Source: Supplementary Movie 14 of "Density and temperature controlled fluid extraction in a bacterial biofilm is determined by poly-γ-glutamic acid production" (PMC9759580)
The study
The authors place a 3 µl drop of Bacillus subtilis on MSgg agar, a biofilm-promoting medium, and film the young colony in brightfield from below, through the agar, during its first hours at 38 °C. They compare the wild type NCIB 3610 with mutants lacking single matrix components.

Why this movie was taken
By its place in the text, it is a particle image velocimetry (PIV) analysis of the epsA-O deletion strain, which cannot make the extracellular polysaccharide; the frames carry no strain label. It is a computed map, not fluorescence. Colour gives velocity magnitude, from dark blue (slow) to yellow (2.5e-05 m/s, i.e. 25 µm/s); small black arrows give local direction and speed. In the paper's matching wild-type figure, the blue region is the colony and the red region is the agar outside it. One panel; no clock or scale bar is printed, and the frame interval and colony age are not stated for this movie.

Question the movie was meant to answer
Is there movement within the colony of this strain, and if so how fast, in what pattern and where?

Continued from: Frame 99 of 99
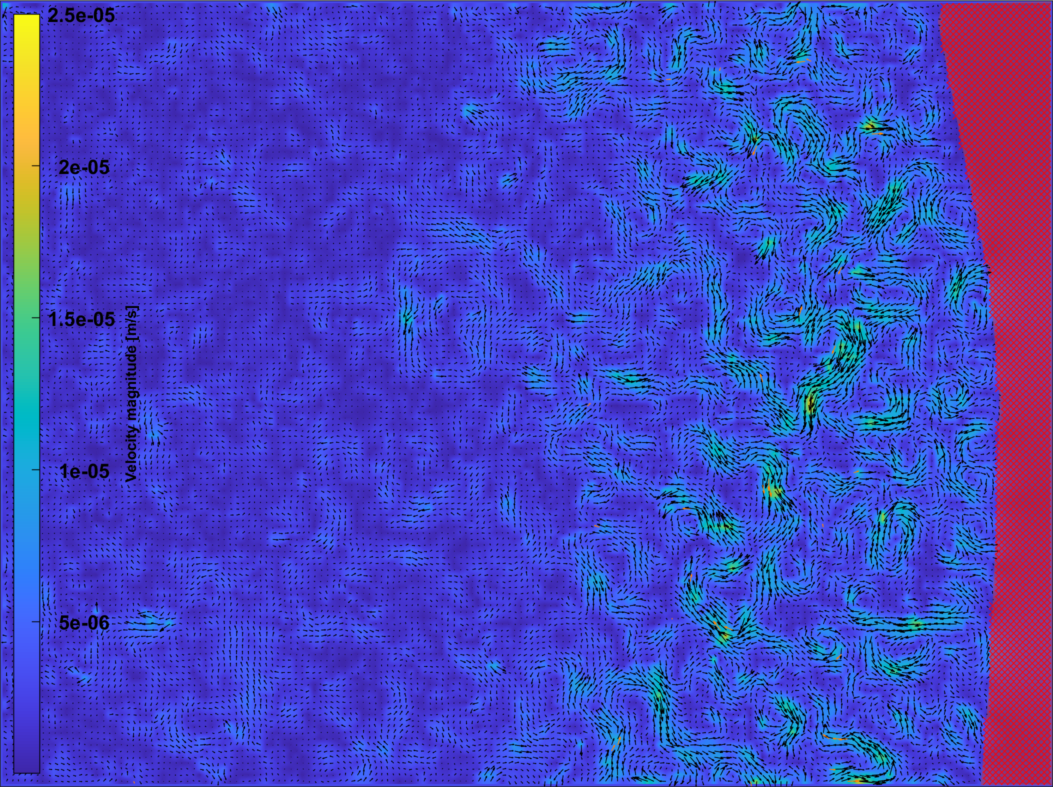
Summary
*B. subtilis* cells in the outer band of this young colony drive a sustained, recirculating flow in a thin liquid film, while the interior stays much quieter. The likely engine is dense, flagellated rods that align with neighbours and push fluid together, in streams that then bend and break up; the map shows the flow, not the rods or flagella. The brightfield recording behind the map carries a clock and scale bar: frames are 0.1 s apart, so the movie spans about 10 s, in a field about 0.9 mm wide.

From frame 1, cells move in short jets and swirls at about 5–12 µm/s, with spots near 15–18. Vortices form in several ways: a stream rolls up (frames 13–19), separate streams join into a large ring (25–31) that opens by 37, and two hairpin limbs close together (53–59). Most last well under a second as clear rings; some jets last longer. The interior creeps at 1–2 µm/s and stirs locally (37–55 and 96–99) but is not recruited. The pattern turns over while the active band keeps its place and average speed through frame 99. The colony edge does not move over these 10 s.

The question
Yes: cells or fluid in this colony move throughout the movie. The band averages about 5 µm/s, fastest some 100–200 µm behind the edge; streams run at 9–13 µm/s with local peaks of 15–18, and readings above 20 are probably mostly tracking errors. The pattern is short-lived streams and vortices, turning equally often either way and without a common direction. Speed falls gradually to half about 350–400 µm behind the edge. The deepest cells measure 1–2 µm/s. That is real movement: their brightfield texture rearranges almost completely within 2 s, whereas in a still colony from the same study it barely changes.

The movie answers clearly that movement exists, and its pattern, speed and place. It answers only partly for the strain: the frames are unlabelled. If this is epsA-O, flow does not require its polysaccharide. Another velocity map of the study, perhaps the wild type, shows slower pockets of flow (averaging about 2 µm/s) behind a nearly still rim, but without labels or ages the difference cannot be credited to the deletion.

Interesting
1. Flow fades gradually inward instead of stopping, and the profile is stable for 10 s. Inner cells may be chained, matrix-bound or short of oxygen, or thickness may hide part of their movement. I am confident of the gradient and of slow inner movement, not of the cause. Testing: image a motility reporter (*hag*) and a matrix reporter (*tapA*) with depth, and vary oxygen.

2. Weak rings and arches, at 4–6 µm/s, appear well inside the quiet zone (frames 38–55 and 97–99). No bubble or clump is visible at the first ring in brightfield, so they could mark sparse motile pockets, or fluid dragged by swimmers. I am fairly sure the motion is real and unsure what drives it. Testing: track sparse fluorescent cells and inert beads together, and repeat with a *hag* or *motA* mutant.

3. Flow near the colony edge lasts longer: within 50 µm of it, about 40% of the velocity pattern persists after 1.5 s, against a tenth or less deeper in the band. Yet streams there do not line up with the edge, so it seems to pin vortices rather than guide flow. A soft wall at the quiet interior has little support: flow there is only slightly biased along it and no longer-lived. The persistence is measured; the pinning is a guess. Testing: compare persistence and direction with distance from the edge over many colonies, and confine dense swimmers between shaped walls.

